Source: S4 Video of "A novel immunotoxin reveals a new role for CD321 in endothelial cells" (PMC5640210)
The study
The authors screen for antibodies that could carry drugs into endothelial cells, using DT3C, a diphtheria toxin fragment that binds an antibody's Fc part and lacks its own receptor-binding domain. DT3C is designed to act only if the antibody complex is taken up by the cell. 90G4 is a rat antibody against CD321, a junctional adhesion molecule.

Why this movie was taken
SVEC4-10 mouse endothelial cells were seeded in a 96-well plate, and 90G4 plus DT3C (100 ng per well) was added one day after seeding. A companion movie shows the isotype control antibody with DT3C. This is a single panel of phase contrast, with no fluorescent marker, taken on an IncuCyte at 21% oxygen, one image every 3 h. The printed clock runs from day 0, 0:00 to day 3, 0:00; whether day 0 is exactly the moment of addition is not stated. Scale bar 300 µm; field 1.58 x 1.19 mm.

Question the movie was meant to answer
How do the cells and their coverage of the dish change over time with this treatment, and do all cells behave alike?

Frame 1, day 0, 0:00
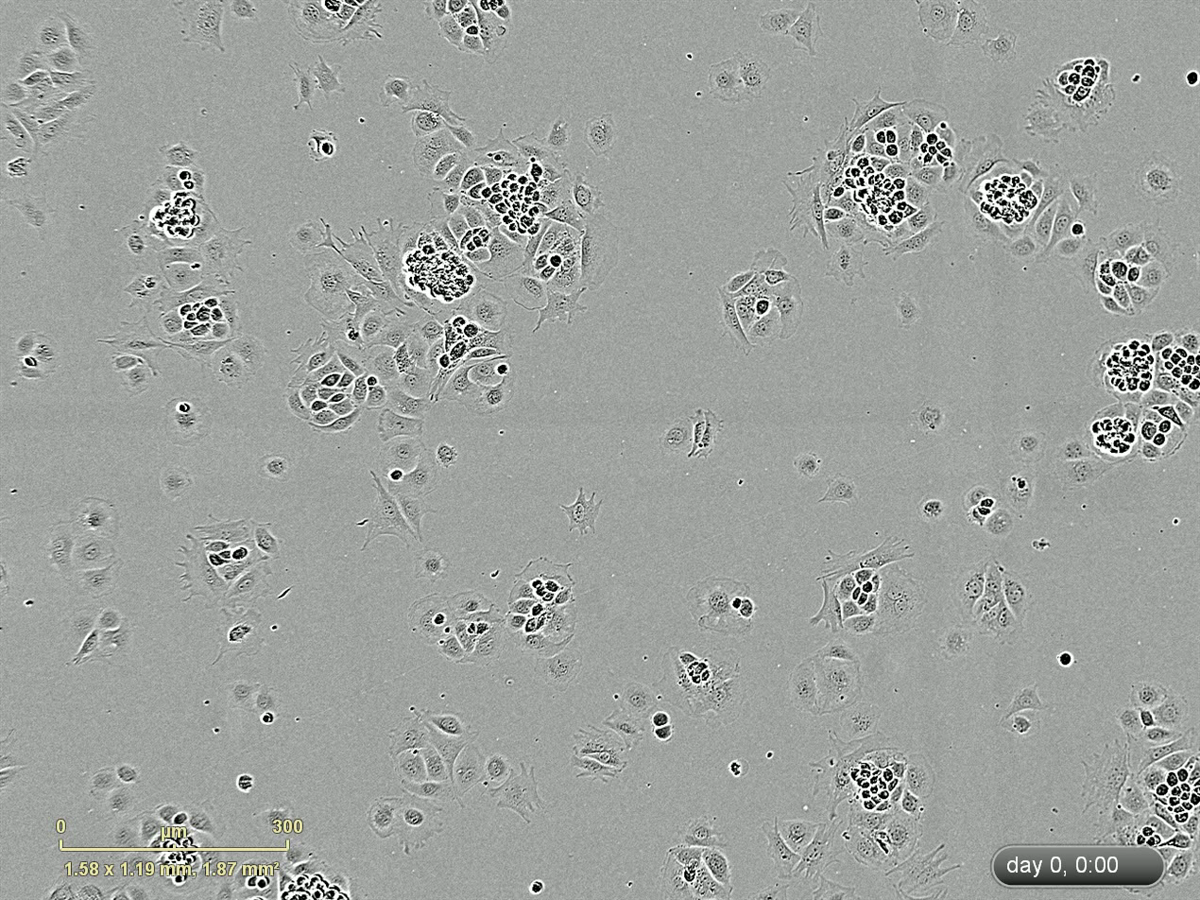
These SVEC4-10 endothelial cells are still colonising the plastic a day after seeding, as islands and scattered single cells with wide bare gaps between them. Most are flat and well attached, with distinct nuclei and nucleoli, and some at island edges extend spiky protrusions. Many islands hold a compact core of rounded, strongly refractile cells ringed by spread ones. These are probably seeding clumps that have not flattened, though a still image cannot exclude dividing or dying cells among them. A few isolated round cells and fragments may be unattached or dead.

Healthy cells of this SV40-immortalised line would be expected to spread, divide and close the gaps into a monolayer. CD321 (JAM-A) helps organise their contacts, and 90G4 uses it as a handle. If a cell internalises CD321 with 90G4 and DT3C, the toxin's catalytic domain should escape from acidifying endosomes and inactivate elongation factor 2, halting protein synthesis. Death would then be delayed, as existing proteins run down.

The movie therefore probes uptake through its consequence, not directly. I see no widespread collapse yet, so this serves as the baseline, though it may not be exactly pre-treatment. Lone cells, island margins and packed cores can now be compared for differences in sensitivity.

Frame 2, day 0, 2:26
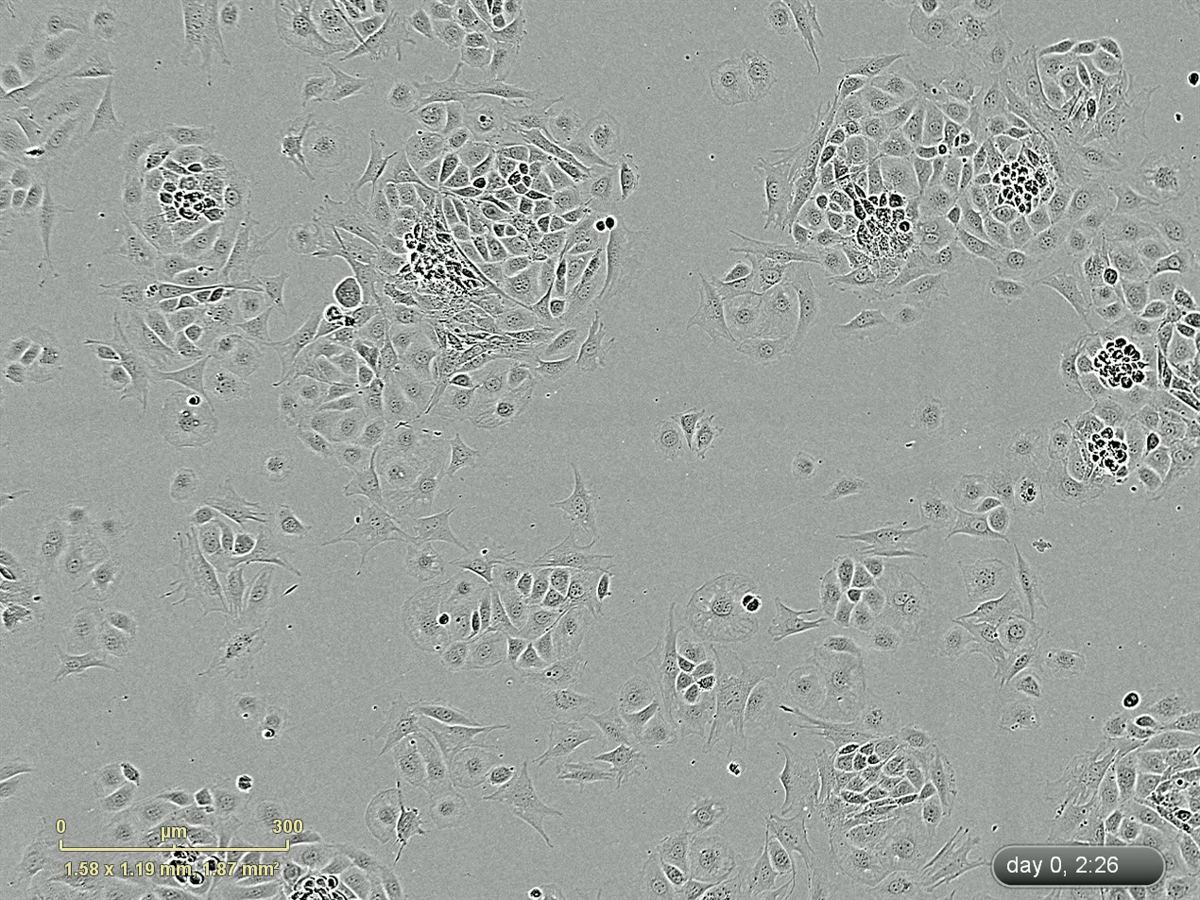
The endothelial cells are still colonising the dish, mainly by unpacking their clumps. Many refractile cores have shrunk or disappeared, and flat cells with clear nuclei now lie around them. Several islands have widened, and in the upper right neighbouring ones have joined into a continuous sheet. This supports the earlier guess that many core cells were alive but unspread. Division may contribute, but more than two hours of it could hardly supply so many new flat cells, so integrin adhesion and actin-driven spreading probably did most of the work.

The behaviour is uneven: two cores near the right edge stay largely compact, some others look ragged and granular, and several lone cells have barely moved. The granular cores could be cells flattening over one another or early damage.

No general toxin effect is visible. That does not argue against uptake of 90G4–DT3C, because spreading can run on existing adhesion and cytoskeletal proteins even if synthesis is starting to fail.

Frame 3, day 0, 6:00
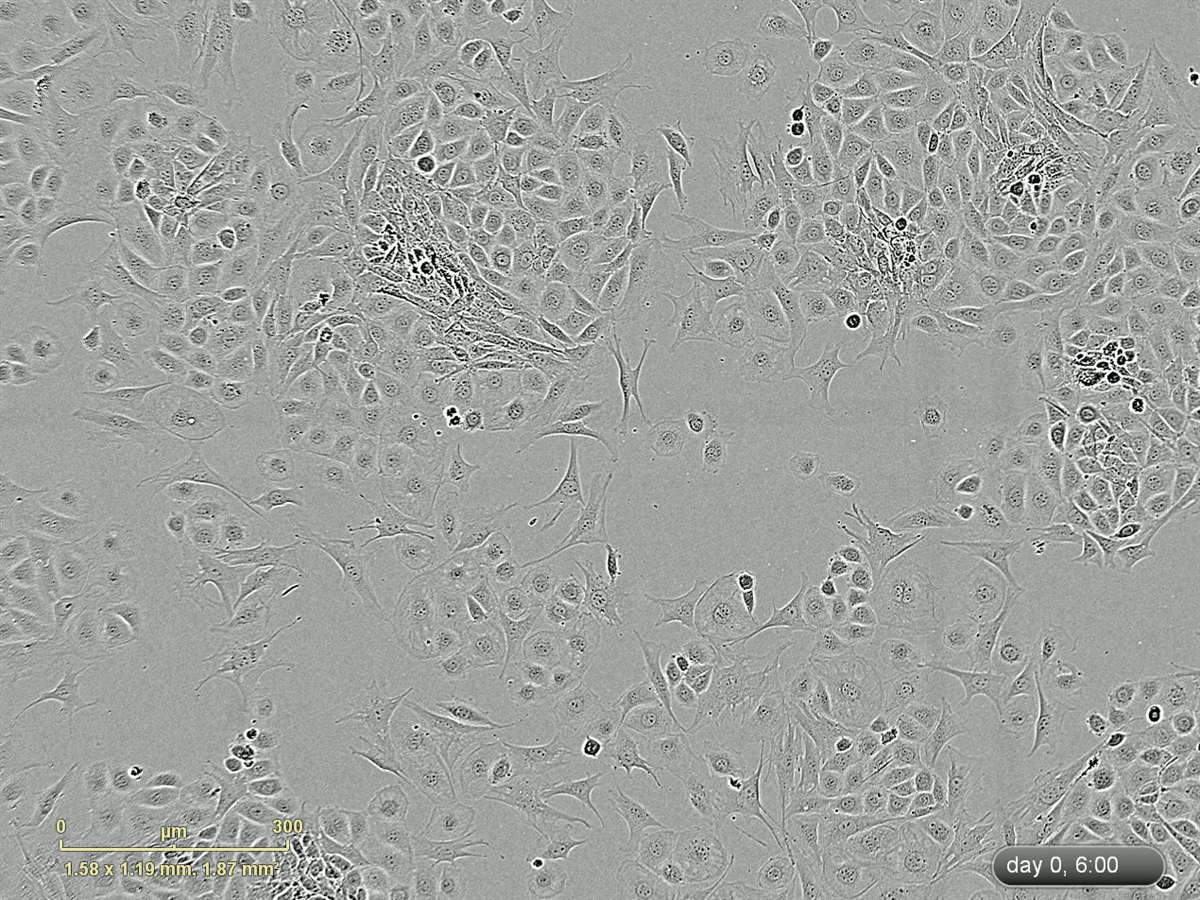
The endothelial islands are still advancing and merging into sheets, so adhesion and actin-driven spreading remain intact across most of the population. The left-hand islands now almost meet, and edge cells extend pointed protrusions into the remaining gaps. Both compact cores near the right edge have opened: the lower has become mostly flat, tightly apposed cells, while the upper is only partly dispersed. Their earlier compactness was therefore mainly slow spreading. The two cores above them have turned from rounded beads into streaky, overlapping cells, which favours crawling over one another as the source of the granular texture, though some debris or damage may be mixed in.

Three lone cells in the right-hand gap have stayed small and nearly stationary, perhaps for lack of neighbours or because they are already impaired. Scattered dark, rounded cells, including a pair with small fragments beside it, could be dividing or dying. Coverage is still rising, so any block in protein synthesis has not yet stopped colonisation.

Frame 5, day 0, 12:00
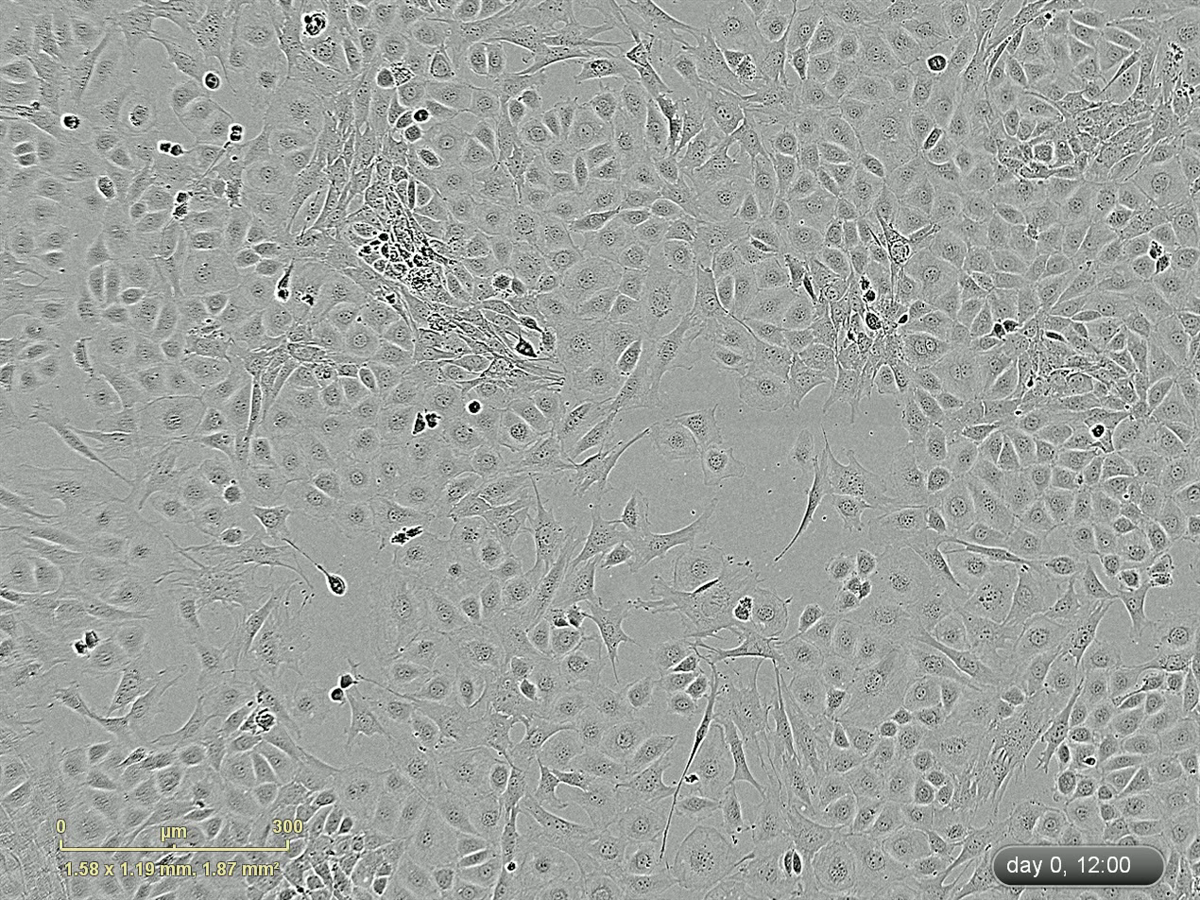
The endothelial cells are still closing the dish, so spreading and contact formation continue to outpace any loss. The right-hand islands have moved into the central gap and the left-hand ones have largely joined, leaving smaller openings crossed by thin, drawn-out cells. The bead-like core near the right edge has unpacked into flat, overlapping cells, while the large left-centre core keeps refractile, granular material. Two of the lone cells in the right-hand gap remain small and hardly move; neighbours have come to them.

Alongside this, dark, compact cells or pairs now lie both within sheets and at their edges, some looking fragmented, and two cells at the left-hand gap have rounded up while still tethered by a long tail. Smooth round cells could be in mitosis and tight pairs could be fresh daughters, whereas lumpy ones probably mark early apoptosis. The isotype-treated companion sheet carries a similar scatter of dark cells at this clock time, so background division and death are enough to explain them and a toxin effect need not have begun.

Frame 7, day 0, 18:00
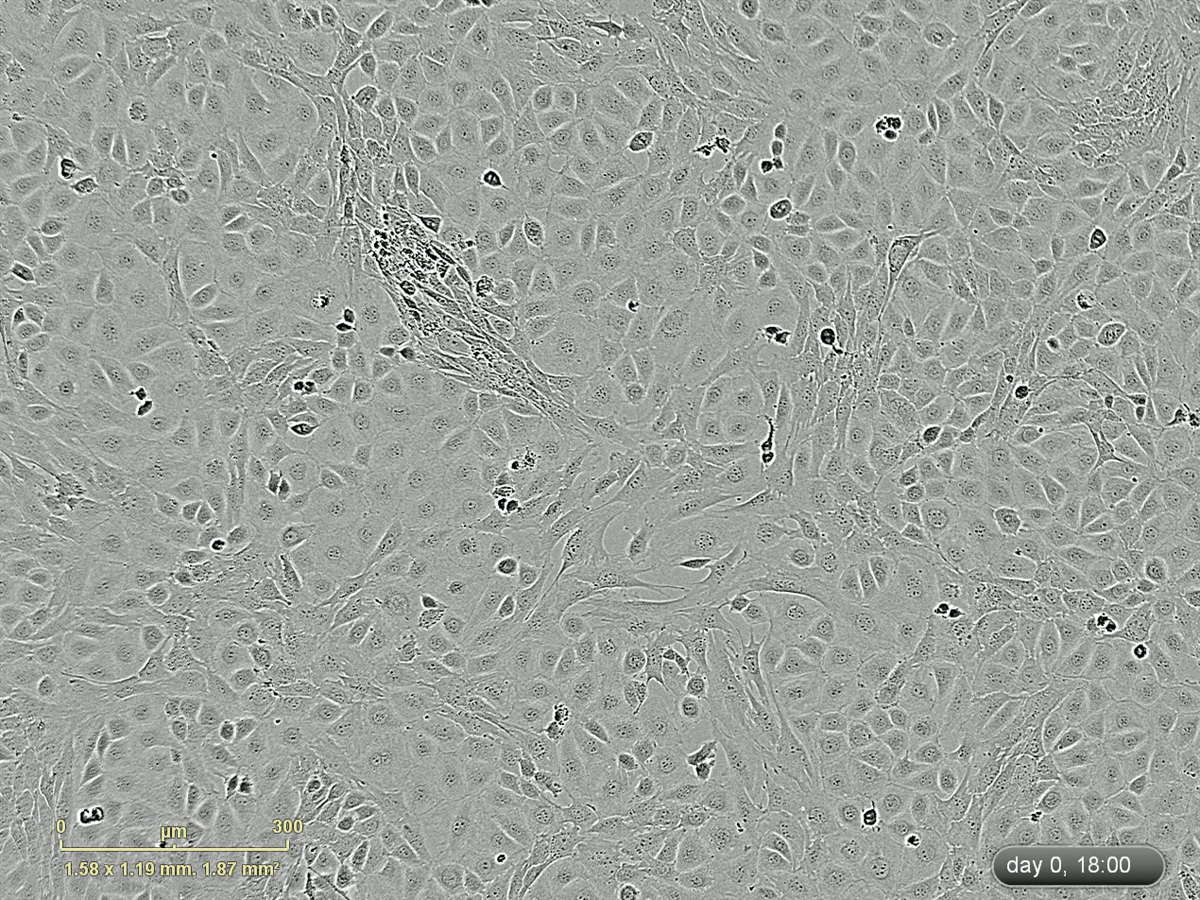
The endothelial cells have now nearly completed a monolayer. The left-hand gap is covered and the central one is reduced to thin openings bridged by elongated cells, most of this closure coming in the first half of the interval. Spreading, migration and probably division still outpace loss, so any block of protein synthesis is either incomplete or not yet limiting for most cells.

Dark rounded cells remain scattered through the sheet without an obvious surge. Few can be matched from one image to the next, and the sheet stays closed around them. Some adjacent small, compact pairs resemble fresh daughters, while lumpy clusters with fragments still look like dying cells.

The large left-centre core has not flattened. It has become a band of aligned, overlapping cells with coarse dark granules, perhaps crowded cells holding debris from dead neighbours. It remains the clearest local exception to an otherwise healthy-looking sheet.

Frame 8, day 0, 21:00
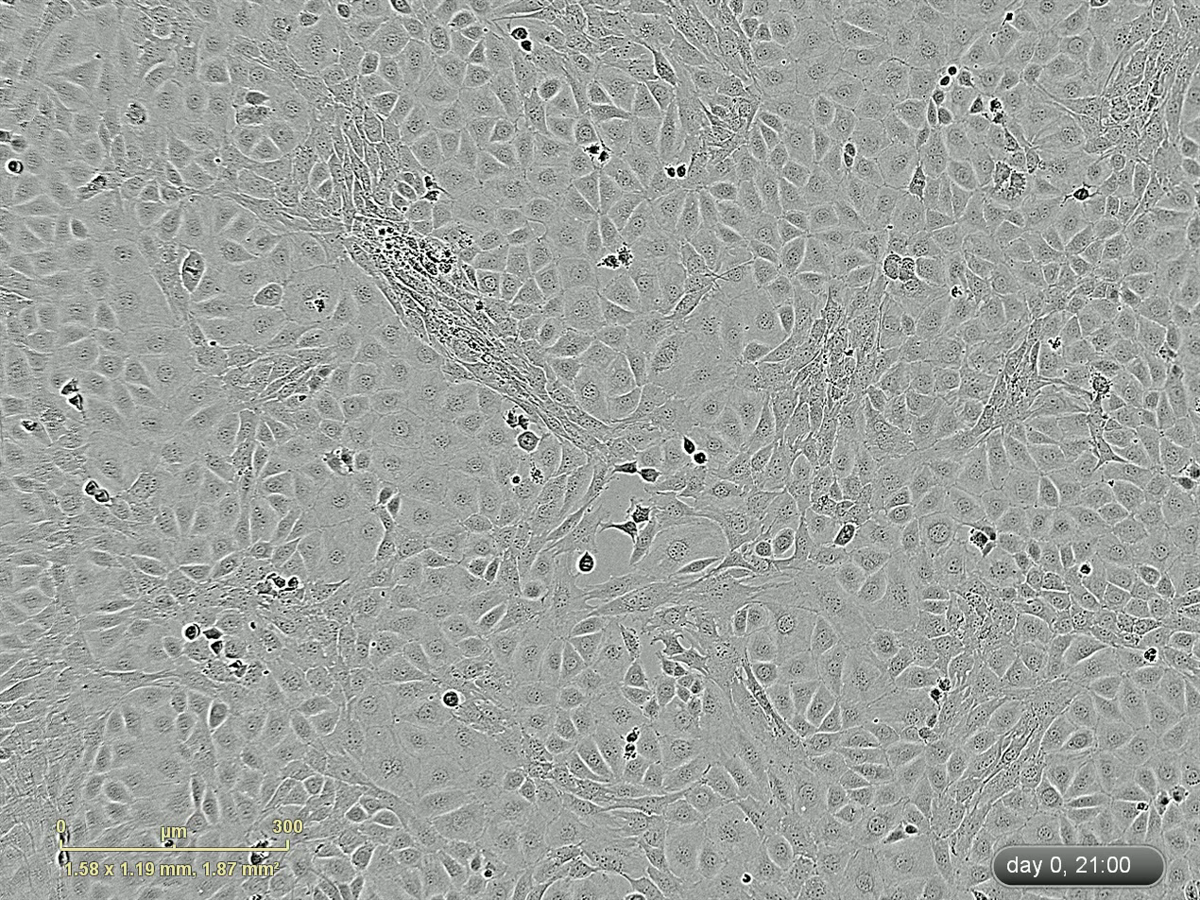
The endothelial sheet is now close to confluent, and its cells are beginning to crowd. The slit-like openings below centre have mostly sealed, cells beside the left-centre band look more tightly packed, and streaks of elongated, overlapping cells stand out more in the right half. Continued division and migration in a nearly filled dish would explain this, so toxin action is still not limiting the population as a whole.

The left-centre band has drawn into a longer, narrower cord with fewer coarse granules along much of it. Its cells are therefore still rearranging, perhaps pulling along their shared axis while debris is shed or engulfed.

Closure is not uniform: one small central opening has widened slightly, with two dark, spiky cells beside it. These may be retracting and dying, or moving into the space. Nearby compact pairs could be recent daughters, whereas the lumpy clusters look apoptotic. Neither kind clearly surges, and any loss remains local, without spreading through neighbours.

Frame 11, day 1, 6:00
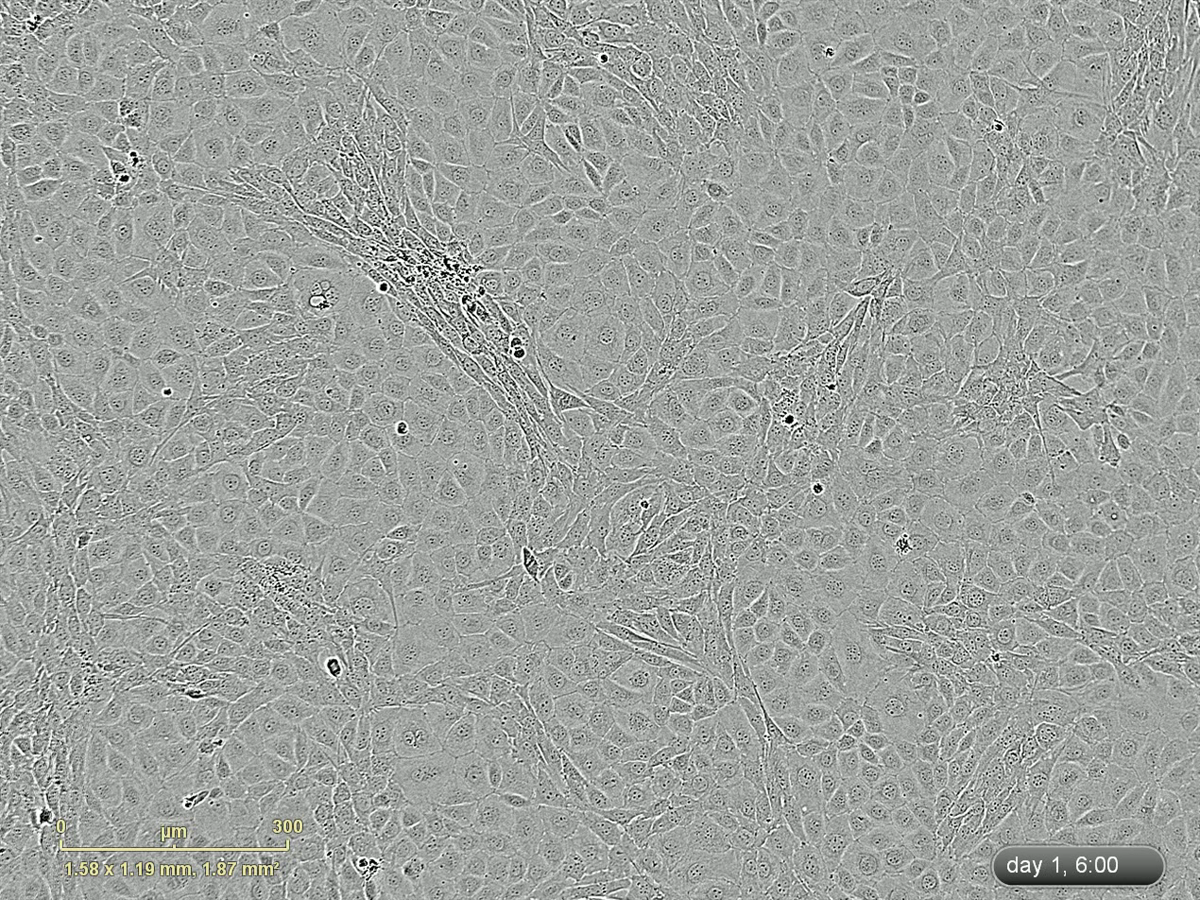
The endothelial cells have completed their monolayer. The last central opening sealed in the first third of the interval, and elongated, overlapping cells now run through that site. So quick a closure suggests the dark, spiky cells beside it were not the start of a spreading loss, though I cannot follow each one.

Across the sheet, dark rounded cells and compact pairs have become much scarcer, and most cells look flatter, with weaker halos and clear nucleoli. Both divisions and deaths probably contributed to the earlier dark cells, so their decline could mean crowding is slowing the cycle, with debris shed or engulfed. The isotype-treated companion sheet loses about half of its dark cells as it becomes confluent, so crowding can explain most of the fall here. Partial loss of protein synthesis could still cut mitosis further, since cyclins turn over quickly, but nothing in the movie requires it.

The left-centre cord persists, still granular near its upper middle, and a large cell beside it has gone from granular to vacuolated, perhaps from digesting debris or from stress. Any lethal toxin effect remains hidden or confined to a few cells.

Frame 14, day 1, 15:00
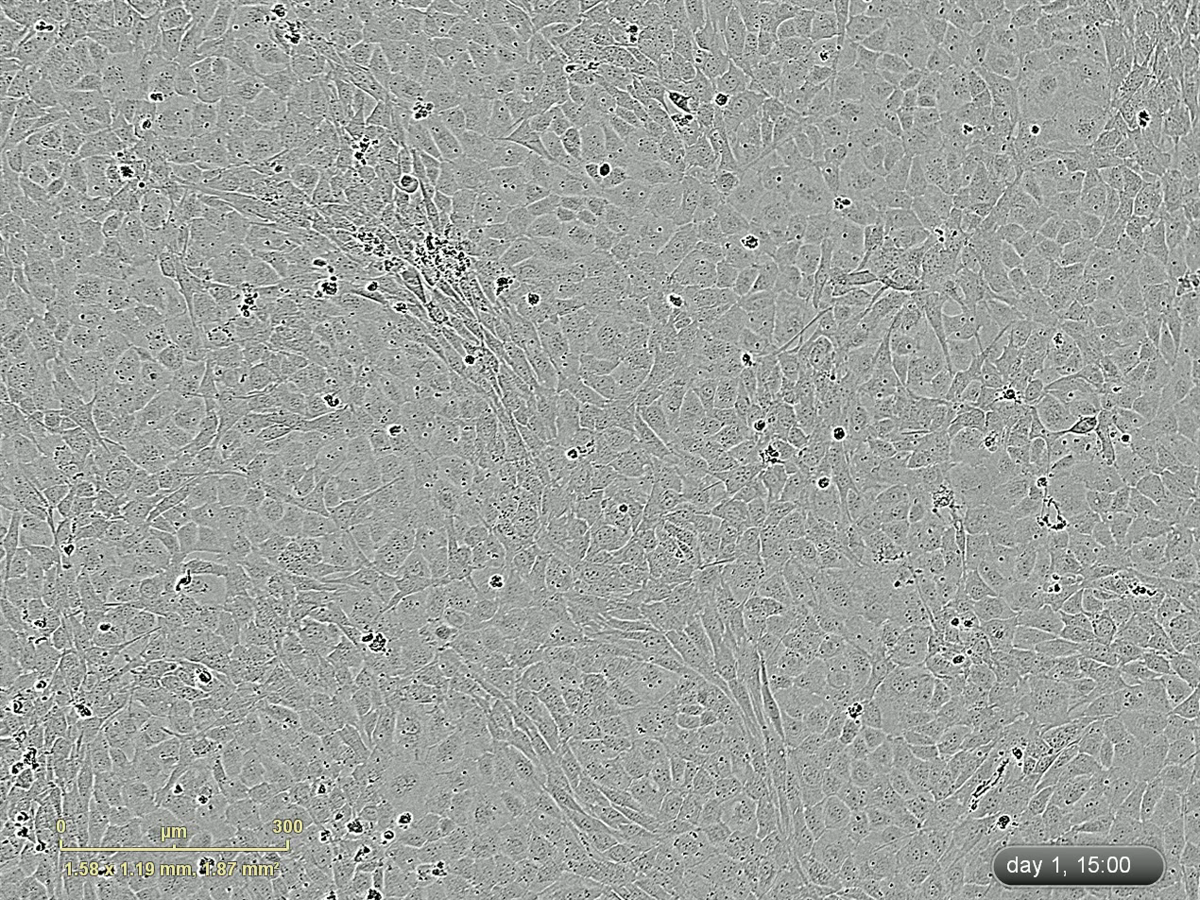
The endothelial monolayer has entered a phase of scattered cell death while remaining essentially closed. Lumpy, refractile bodies increase through the interval, most in its last third, and from its middle third fine dark particles pepper the sheet, as expected if dying cells are breaking into apoptotic fragments. The vacuolated cell beside the cord collapsed into a granular cluster and then a compact remnant as neighbours covered the space around it, so stress leading to death now fits better than debris digestion, which I offered earlier.

Survivors still spread: a small opening in the lower right, holding a rounded cell, appeared early and closed within three hours. The cord has loosened, with debris gathered at its upper middle. Nuclei and nucleoli look less distinct, perhaps from cell stress, though a focus shift could contribute.

This delayed, patchy loss fits DT3C gradually exhausting short-lived survival proteins, with cells differing in uptake or tolerance. The isotype-treated companion sheet, confluent by the same clock time, shows no comparable rise in lumpy bodies or fine particles, so crowding or spent medium alone does not explain it. An effect of 90G4 itself on CD321 remains possible.

